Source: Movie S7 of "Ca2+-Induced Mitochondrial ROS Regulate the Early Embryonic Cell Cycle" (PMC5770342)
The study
The authors use Xenopus laevis oocytes, eggs and embryos carrying fluorescent sensors to study ROS around fertilization or artificial egg activation, how calcium and mitochondria relate to them, and what they do in the early cell cycle.

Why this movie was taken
It is a control for experiments using mitochondrial inhibitors. Mature (progesterone-treated) oocytes express R-GECO, a genetically encoded calcium sensor that is brighter when calcium rises, shown in grey. They are activated by a laser wound, which mimics pricking. Six labelled panels, one treatment each: top row, DMSO (solvent control), rotenone (complex I inhibitor), malonate (complex II); bottom row, azide (complex IV), antimycin (complex III), oligomycin (ATP synthase). Doses for this movie are not stated separately. No clock or scale bar is visible in the frames supplied; frame interval and scale are not given.

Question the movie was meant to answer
How does the calcium signal behave over space and time in laser-wounded mature oocytes under each treatment, and does it differ from the DMSO control?

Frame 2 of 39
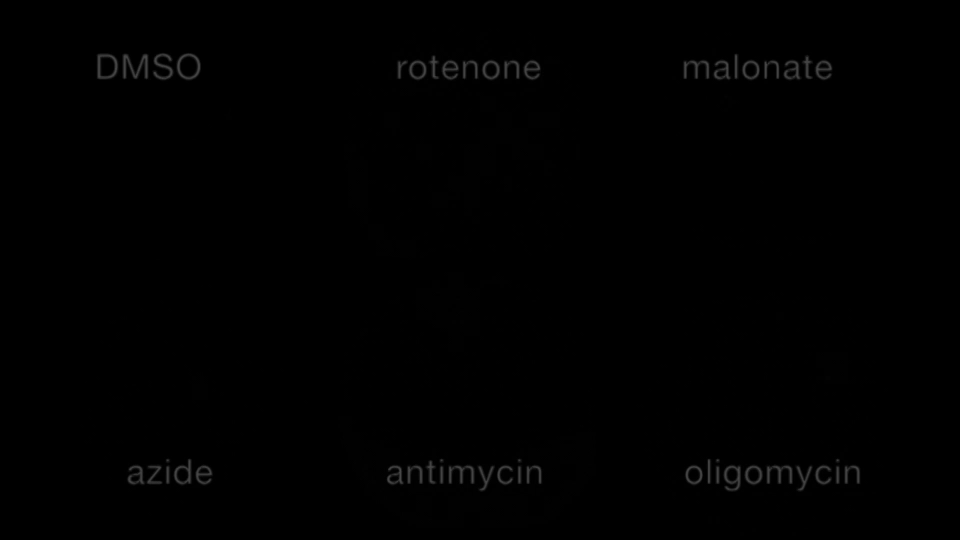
Six mature Xenopus oocytes, arrested at metaphase II, are poised for the calcium rise that normally comes with the sperm. Their endoplasmic reticulum is packed with calcium and, from other work, is sensitised during maturation so that IP3 receptors can relay release from one patch to the next as a wave [PMC3227640]. That wave leads to cortical granule exocytosis and, through CaMKII and calcineurin, ends the meiotic arrest [PMC4227238]. Here a laser wound stands in for the sperm: calcium entering through torn membrane should probably ignite the same store release. Mitochondria matter because they can take up calcium and supply ATP to the pumps that refill the ER. The inhibitors block complexes I to IV or ATP synthase, so the test is whether the wave still starts, crosses the cell and decays as in DMSO.

At this point no oocyte shows a propagating wave. R-GECO is almost dark in all six, as expected of low resting calcium, although the labels are at less than a third of full brightness, so the movie is fading in and the absolute baseline is unreliable. What shows faintly is probably resting sensor: the outline of the rotenone oocyte, and under antimycin a broad band along one flank plus a separate patch, perhaps where the cortex is paler. Oligomycin and azide have only faint small patches, too near the noise to read as wound calcium or to rank treatments.

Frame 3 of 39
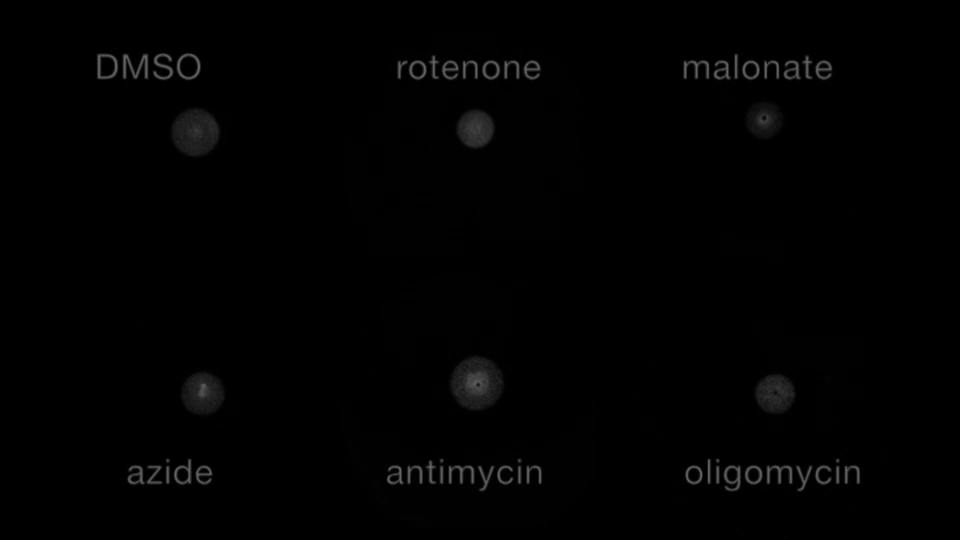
All six oocytes have now answered the wound with a local calcium rise, so none of these blocks prevents the first response. R-GECO lights a round patch in each, from about an eighth of the oocyte's width under malonate to a fifth under antimycin. The even signal and abrupt edge, clearest in DMSO and rotenone, fit calcium already being relayed from ER store to ER store, since entry plus diffusion alone should fade gradually outward. A patch by itself does not prove a wave, though: in the authors' companion movies the wound also lights up in immature oocytes and in oocytes overexpressing an IP3 phosphatase, where nothing sweeps across the cell. Under malonate, antimycin and oligomycin, a small dark central spot probably marks cortex destroyed or sensor bleached by the laser. A brighter core under azide, antimycin and malonate may reflect calcium entering there.

The malonate, rotenone and oligomycin patches are the smallest, but differences in wound timing or size could explain that, and the fade-in still limits brightness comparisons. Antimycin's flank band and patch, and oligomycin's spot, lie away from the wounds and keep their faint glow, so they are resting features of those cells.

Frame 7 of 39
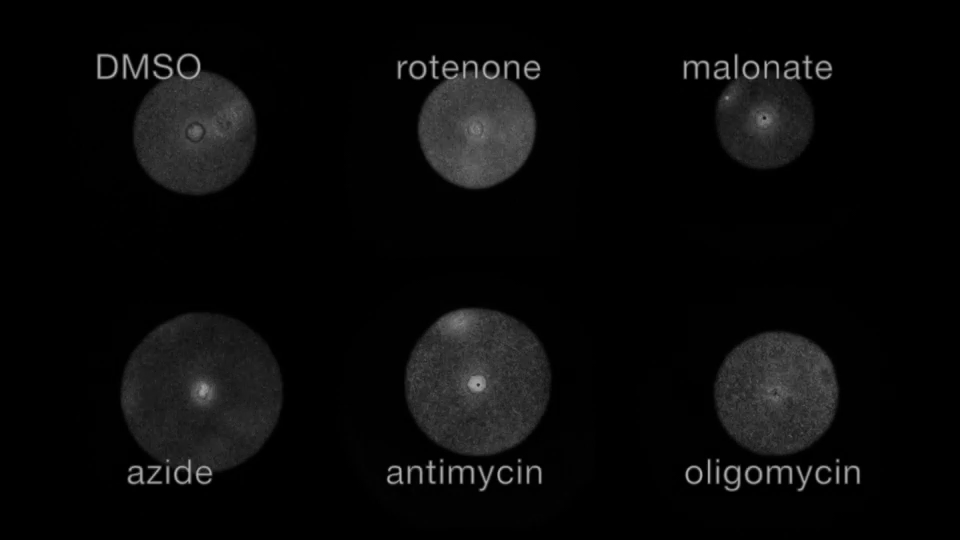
A self-propagating calcium wave is now crossing all six oocytes, so blocking any complex, or ATP synthase, leaves the ER relay able to run, provided the drugs were acting. Each sharp front has advanced by nearly equal steps, roughly tripling the lit region's width. That near-constant speed supports stores triggering their neighbours through IP3 receptors and calcium feedback; diffusion from the wound would slow with distance. Behind the front R-GECO stays lit, so release is still roughly matching clearance.

The azide wave is about one and a half times as fast as DMSO's and has overtaken antimycin's, which is about 1.2 times as fast. Rotenone and oligomycin are near control, malonate slower at about 0.84. Weaker mitochondrial calcium uptake could speed a front, but one oocyte per treatment, and possibly different scales or intervals, cannot show that. Untreated mature oocytes in the authors' companion movies also differ about 1.4-fold in how much of their width the wave covers per image, if those were taken at the same interval.

The wound stays brightest under azide, antimycin and malonate, probably from continuing entry. Away from the wound, local bright spots in DMSO, antimycin and malonate may reflect thinner pigment or denser ER; antimycin's was already faintly visible before the front arrived.

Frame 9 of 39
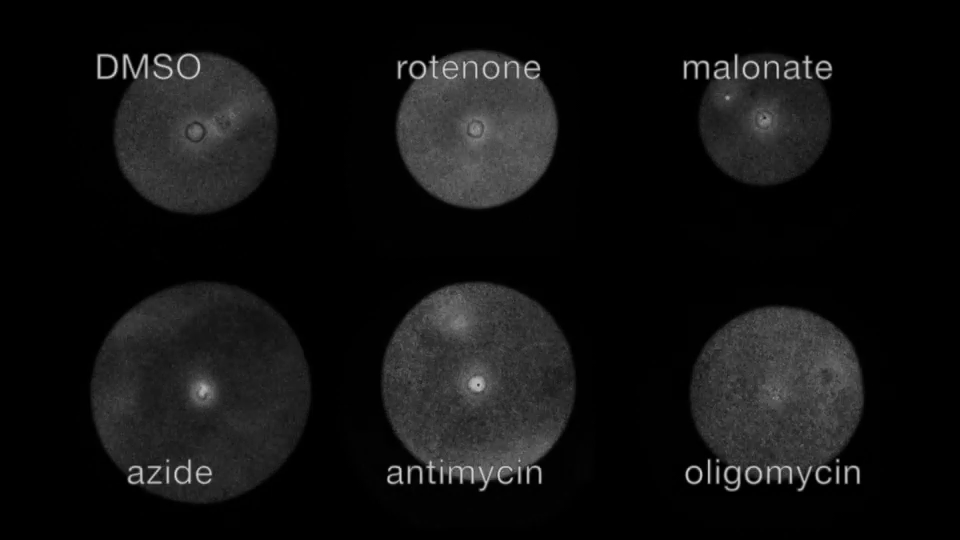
The calcium wave keeps regenerating outward in all six oocytes, its lit area still round and sharply bounded, so release at the front is not running out of fuel or stored calcium under any inhibitor. Frame 8 repeats frame 7, so this advance is a single acquisition and the wave never paused. Azide's front gained about 1.5 times as much width as DMSO's and malonate's about 0.8; rotenone matches DMSO, while antimycin and now oligomycin gained about 1.3 times as much, differences that single oocytes cannot resolve.

Behind the front the first hint of clearance appears. The movie is still fading in, so R-GECO should look brighter from image to image; allowing for that, the cytoplasm swept earlier has dropped by about a tenth in DMSO, rotenone, azide and antimycin, but not under malonate or oligomycin. Azide's interior is also darker than parts of its rim, which could be clearance or uneven pigment. The antimycin and malonate bright spots stayed put as the front passed, so they are fixed features rather than second ignition sites, possibly pigment-poor cortex such as the maturation spot. A dark ring around the wound has become clearer under rotenone, resembling the one in DMSO; it may be cortex and pigment drawing together as repair begins.

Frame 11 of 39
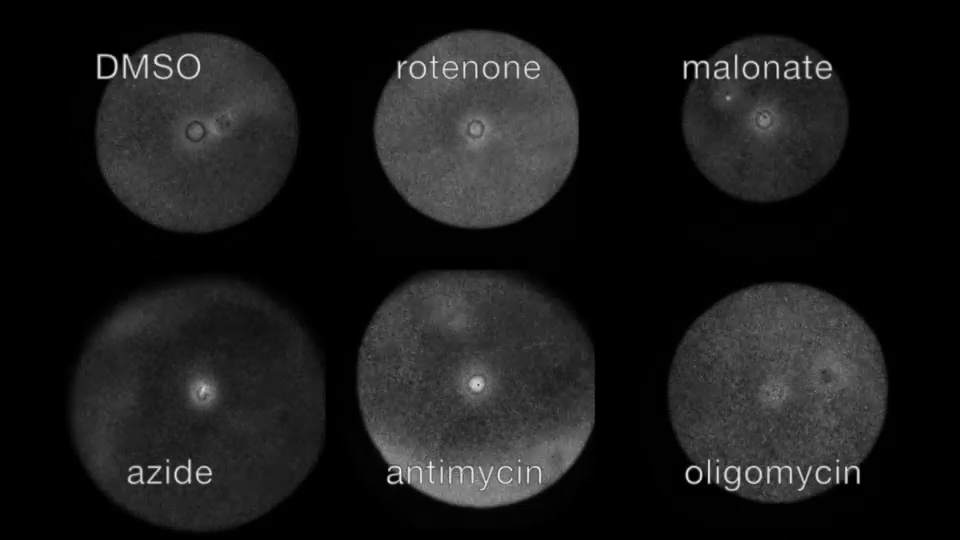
The calcium wave is still regenerating in every oocyte. Under azide, and on one side under antimycin, it has now reached the cell's curved flank: there the once-sharp front turns into a soft, dim margin, probably because the surface falls out of focus, not because the relay fails. The straight edges are where the image field ends. Where azide's front is still clear, it gains about 1.5 times DMSO's advance, antimycin's about 1.25 times; oligomycin is ahead by about 1.2 times, rotenone slightly ahead of DMSO, and malonate slightly behind. DMSO's pace remains steady, as expected of an ER relay.

Antimycin's bright spot has dimmed while its newly swept rim glows strongly. The spot is a fixed feature, so its fading means that calcium there was briefly raised and is now being cleared. The bright rim lies where a band glowed faintly before the wave came, so it is probably paler cytoplasm toward the equator through which the sensor shows better. The wound remains brightest under azide and antimycin. Global recovery is still hard to see, because the fade-in hides it, but once that is allowed for the swept centre keeps slipping in DMSO, rotenone, azide and antimycin.

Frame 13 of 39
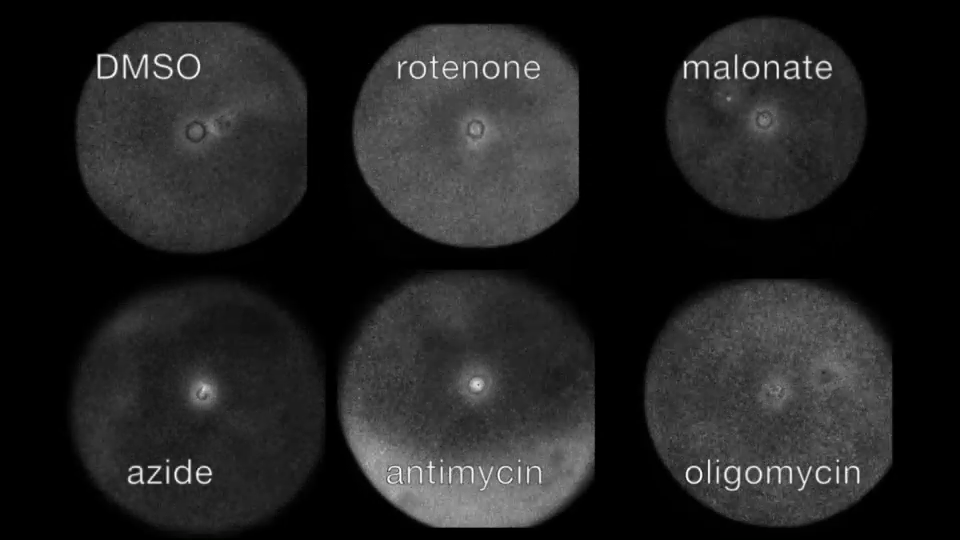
The calcium wave is finishing its sweep of the imaged surface in most oocytes, and the ER relay shows no sign of stalling under any inhibitor. DMSO's front advances by about its previous step, rotenone's matches it, malonate's gains about 0.85 times as much and oligomycin's about 1.2 times. Antimycin's lead has disappeared where its margin is softening, probably because the surface curves away; azide's oocyte is already filled, so its speed can no longer be read.

Antimycin's bright region extends outward with the front while its inner boundary stays put. A trailing edge of calcium clearance should move, and this band was faintly visible before the wave arrived, so thinner pigment, probably near the equator, best explains its border. Within it and at the separate bright spot, R-GECO still falls, fastest of all in antimycin's interior. The signal also dims across azide's interior and in the swept centres of DMSO, rotenone and oligomycin, while malonate's holds steady. That fits early clearance by ER pumps, though sensor bleaching could contribute. The wound stays brightest under azide and antimycin, so calcium there probably remains locally high.

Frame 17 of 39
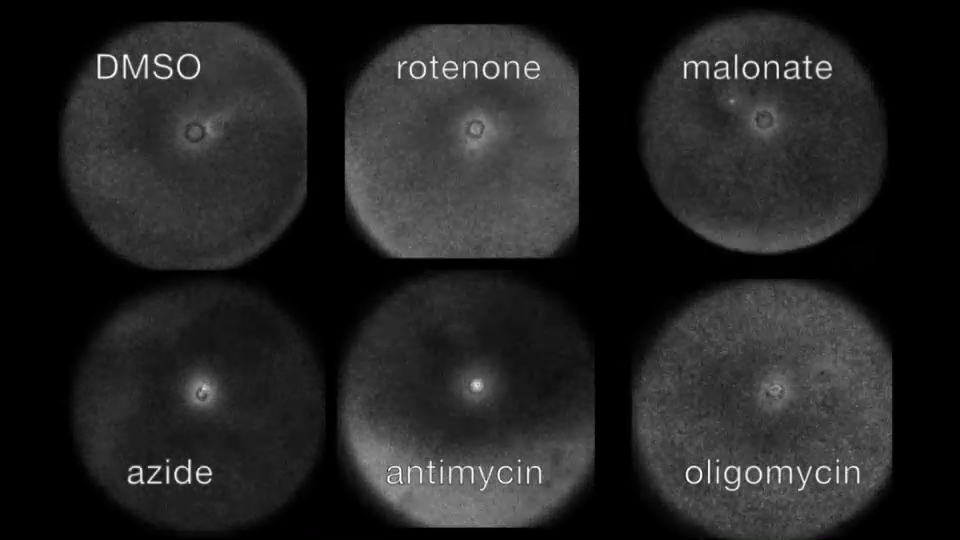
The calcium wave completes its sweep of the visible surface in five oocytes, so the ER relay can cover this area with complex I, III or IV, or ATP synthase, blocked. DMSO, rotenone and oligomycin reach the soft, curved flank. Malonate's wave is last: on one flank its front is still sharp and still travelling, so its lag is real for this cell and its sweep is not yet finished.

Recovery now shows most clearly under antimycin: R-GECO dims strongly over the centre, which was swept first, and somewhat less at the rim. That order fits ER pumps lowering calcium from the wound outward, although bleaching could contribute. The inner boundary of antimycin's rim barely moves, and malonate's front brightens as it enters a flank band that already glowed faintly at rest, so thinner pigment toward the equator remains likely. The wound stays brightest under azide and antimycin, though antimycin's halo weakens slightly. Malonate's wound core, bright until now, has dimmed below the ring around it, perhaps as sensor is lost there or pigment gathers over the hole.

Malonate's small bright spot creeps toward its wound, and DMSO's neighbouring patch may too, suggesting actomyosin contraction moving the cortex.

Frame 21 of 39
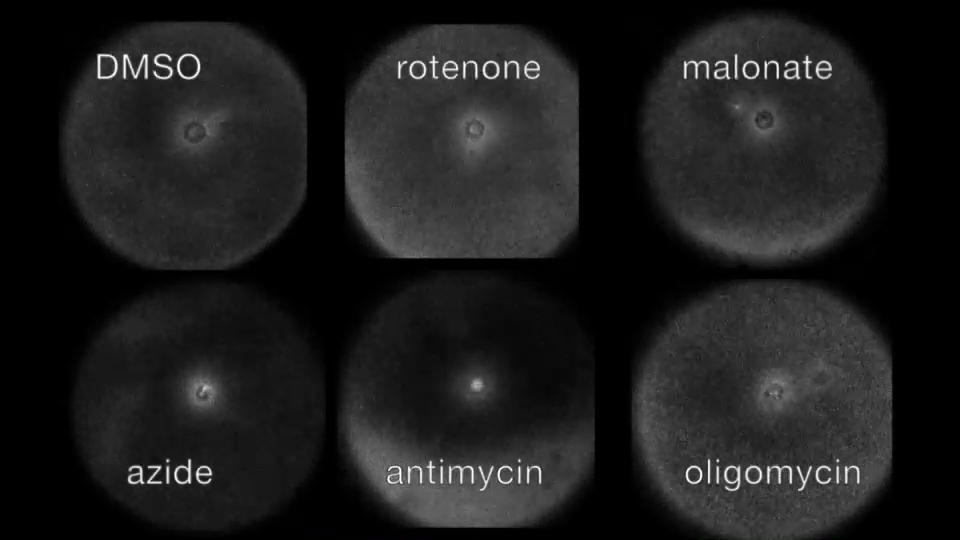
Calcium clearance is now overtaking release in the oocytes: R-GECO dims across the swept surface of all six, including DMSO, with the interior generally darker than the margin. ER pumps are the likely cause, helped little by export, because the plasma membrane calcium pump is taken inside during Xenopus maturation [PMC3227640]; bleaching would also lower the signal. If it is clearance, the pumps still have usable ATP under every inhibitor, perhaps from reserves or glycolysis; the movie does not show how fully mitochondria are blocked. Malonate's wave finishes only now, its last sharp edge moving out into a soft flank.

R-GECO stays bright around the wounds, most strongly under azide; antimycin's core and halo are fading. This may be calcium still entering, but the halo need not be all calcium: in the authors' companion movie a mature oocyte carrying mCherry, which does not sense calcium, also brightens around a laser wound. Malonate's wound centre is now a dark hole.

Malonate's spot moves closer to its wound, faster than before, strengthening the case for cortical contraction. Its path slants past the wound rather than straight into it, so the whole cortex may be moving, not just the wound edge.

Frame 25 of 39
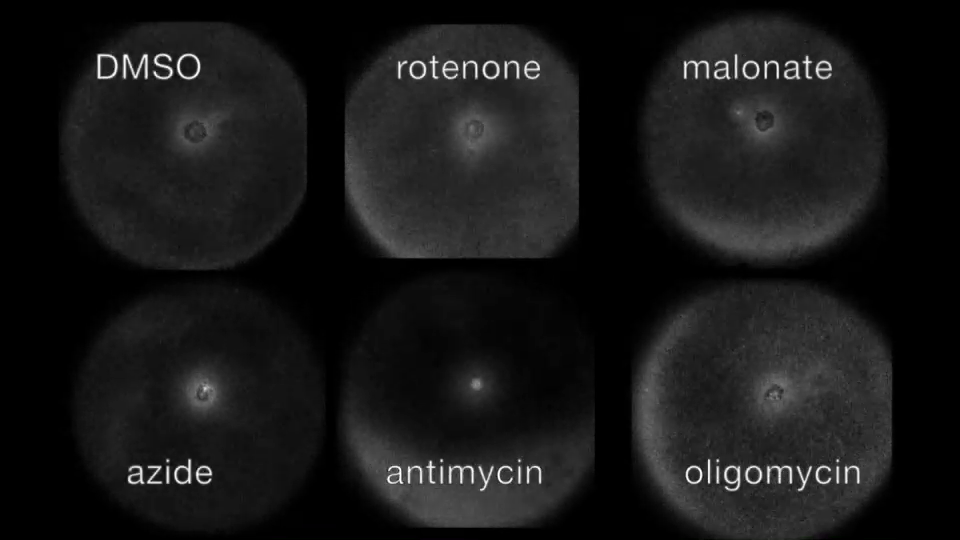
Calcium clearance keeps gaining on release in all six oocytes, DMSO included, with R-GECO falling gradually over the swept surface and no second wave igniting. The fall is now obvious under oligomycin and malonate: their interiors darken while a margin stays bright, as a crescent along one flank. Clearance from the wound outward could leave such a rim, but it does not account for oligomycin's, which gains about a sixth in brightness while the rest of the cell dims. Either calcium rises late there, or the cortex is moving: the activation contraction draws pigmented cortex toward the animal pole and would bring paler, brighter-looking cytoplasm into view behind it. Malonate's crescent does not brighten, but it shifts a little inward, which favours movement. Antimycin's rim dims with a fixed inner boundary. The interior's fall under oligomycin suggests that the ER pumps are not short of ATP, if the drug is acting.

The wounds now decouple from the rest of the cell. Halos persist in all six, strongest under azide, perhaps from local entry, whereas antimycin's shrinks and fades further, consistent with resealing. DMSO's wound centre, like malonate's, has turned darker than its surround. Malonate's spot moves little, so any contraction there has probably slowed.

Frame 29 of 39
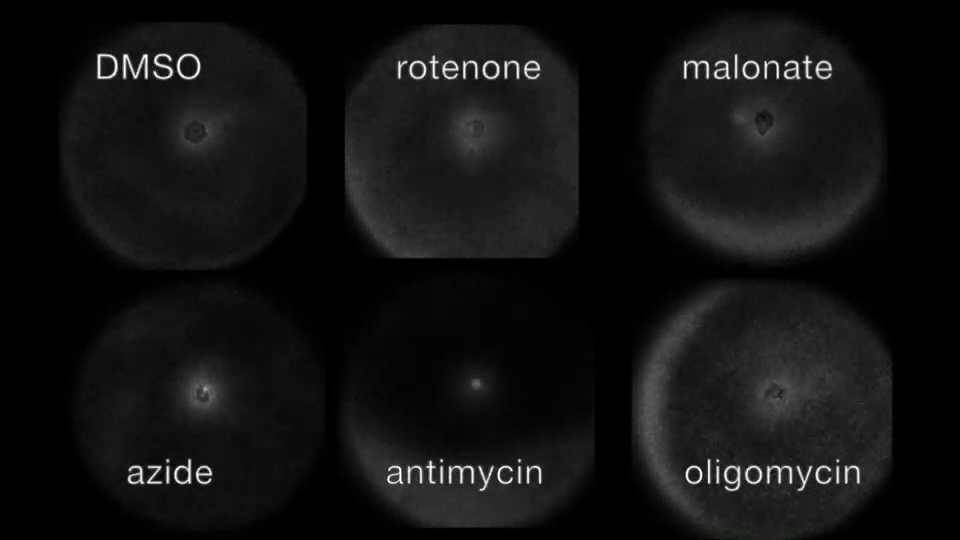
Calcium is still being cleared in all six oocytes, DMSO included. R-GECO falls further across the swept surface and no second wave starts, though bleaching may add to the fall. Antimycin's interior is now nearly dark, at less than a tenth of its peak, against about a third in DMSO, azide and rotenone and nearly a half in malonate and oligomycin. Recovery is therefore under way under every inhibitor, and looks fastest under antimycin, but in one cell. Rotenone's darker zone beyond its wound halo deepens.

The margin behaves differently. Under malonate and oligomycin the crescent's inner border stays sharp or sharpens, and both crescents edge slightly inward. The trailing side of clearance should travel outward, so this favours the activation contraction, known to draw pigmented cortex toward the animal pole and probably uncovering a paler band there, with late calcium still possible.

Wound halos fade slowly, azide's least and antimycin's most, consistent with local entry declining as repair proceeds. The wound centre under oligomycin now also turns dark. Malonate's wound becomes drop-shaped, perhaps reflecting uneven cortical tension, while its neighbouring spot dims but remains separate and keeps drifting.

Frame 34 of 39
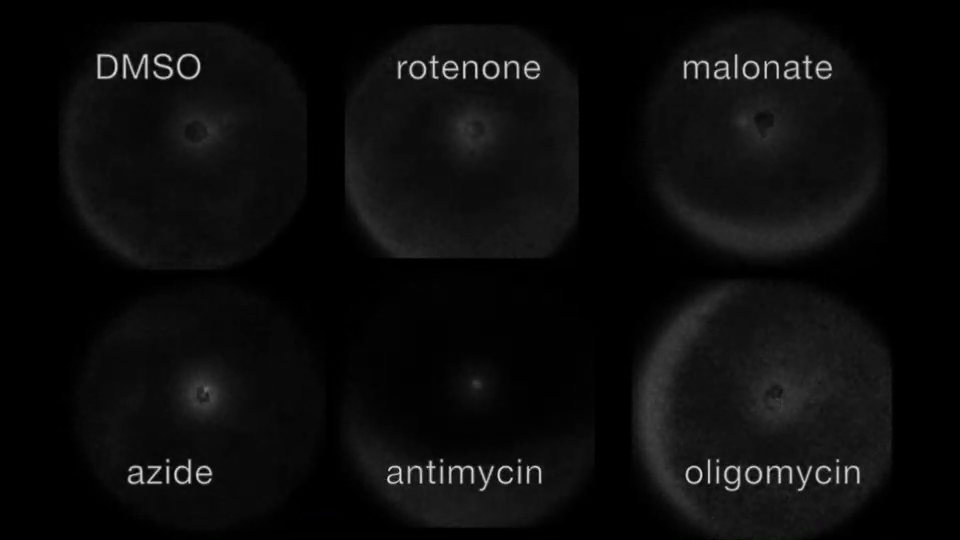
Calcium clearance probably continues in all six oocytes, but the labels now dim too, by about a sixth, so a fade-out exaggerates the overall fall and only changes beyond that are safe. Allowing for it, the cytoplasm still loses roughly a quarter to a half of its R-GECO signal in most cells. Under rotenone the dark zone beyond the wound halo widens and deepens, leaving a rim along one flank. DMSO now shows a similar pale rim around a darker interior, so the rim is part of the control response, not an inhibitor effect. DMSO's rim brightens relative to the label while its interior falls, so it is not simply calcium that has yet to be cleared; cortical contraction exposing paler cytoplasm, or late calcium at the margin, would explain it better. Oligomycin's crescent spreads further inward, toward the wound, as contraction would predict and an outward-moving clearance edge would not. Malonate's inner border is now steady.

Antimycin's wound core weakens more than its label, consistent with resealing, while azide's halo remains the strongest, suggesting calcium there is still locally raised. Malonate's small spot is dim but still distinct beside its wound, and a little closer to it. No second wave starts.

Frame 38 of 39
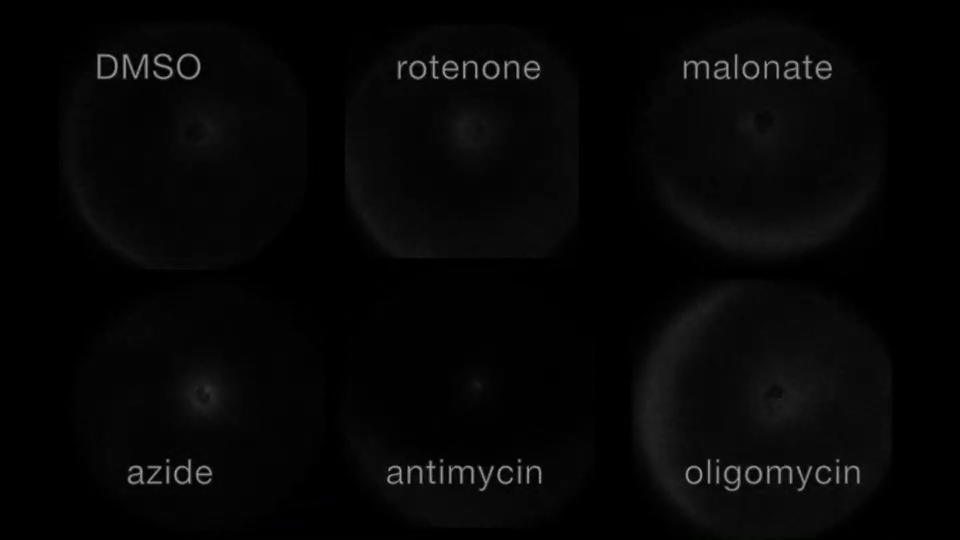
No new calcium response appears in any oocyte over this interval. The labels lose about a third of their brightness but R-GECO loses more, over half across most cells and in most wound halos, so clearance probably continues beneath the movie's fade-out, although very dark signals are displayed too coarsely to measure it. Each wound keeps a weak halo, azide's still the strongest. Oligomycin's crescent has edged a little further inward, again more like moving cortex than clearance, while malonate's holds its place.

Every oocyte has therefore shown one wave followed by a decline, with no second wave. This fits the single activation transient known in Xenopus, unlike the repeated spikes of mammalian eggs [PMC4227238]. Neither ignition, ER relay nor the start of recovery visibly required the targeted complexes or ATP synthase, provided the drugs were acting. If so, any loss of ROS signals under these inhibitors would be hard to blame on a missing calcium wave. Azide's faster and malonate's slower front remain single-cell differences, and full return to baseline cannot be judged.

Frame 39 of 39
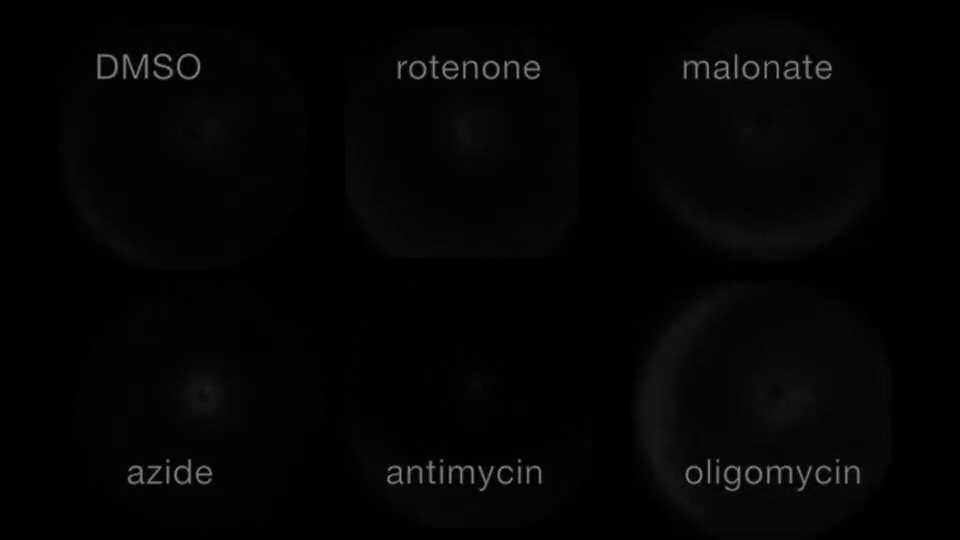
The oocytes show no new calcium event in this last interval. R-GECO and the labels dim together in all six, R-GECO more steeply, but at this darkness the display cuts off weak signal, so the change says nothing safe about clearance. Azide's wound halo is still the strongest, suggesting that calcium there may not have fully recovered when recording stopped. The oligomycin and malonate crescents do not shift measurably between these two images, and they outlast the signal of the interior. The dark wound centres under DMSO and rotenone blur into their halos, but at this signal level that is probably lost contrast, not resealing.

The movie therefore ends with the signal still raised at some wounds and the return to baseline unseen. Its firm result is that a wave started and spread in every oocyte; small effects of the inhibitors on speed or recovery would need more cells and a known time scale.

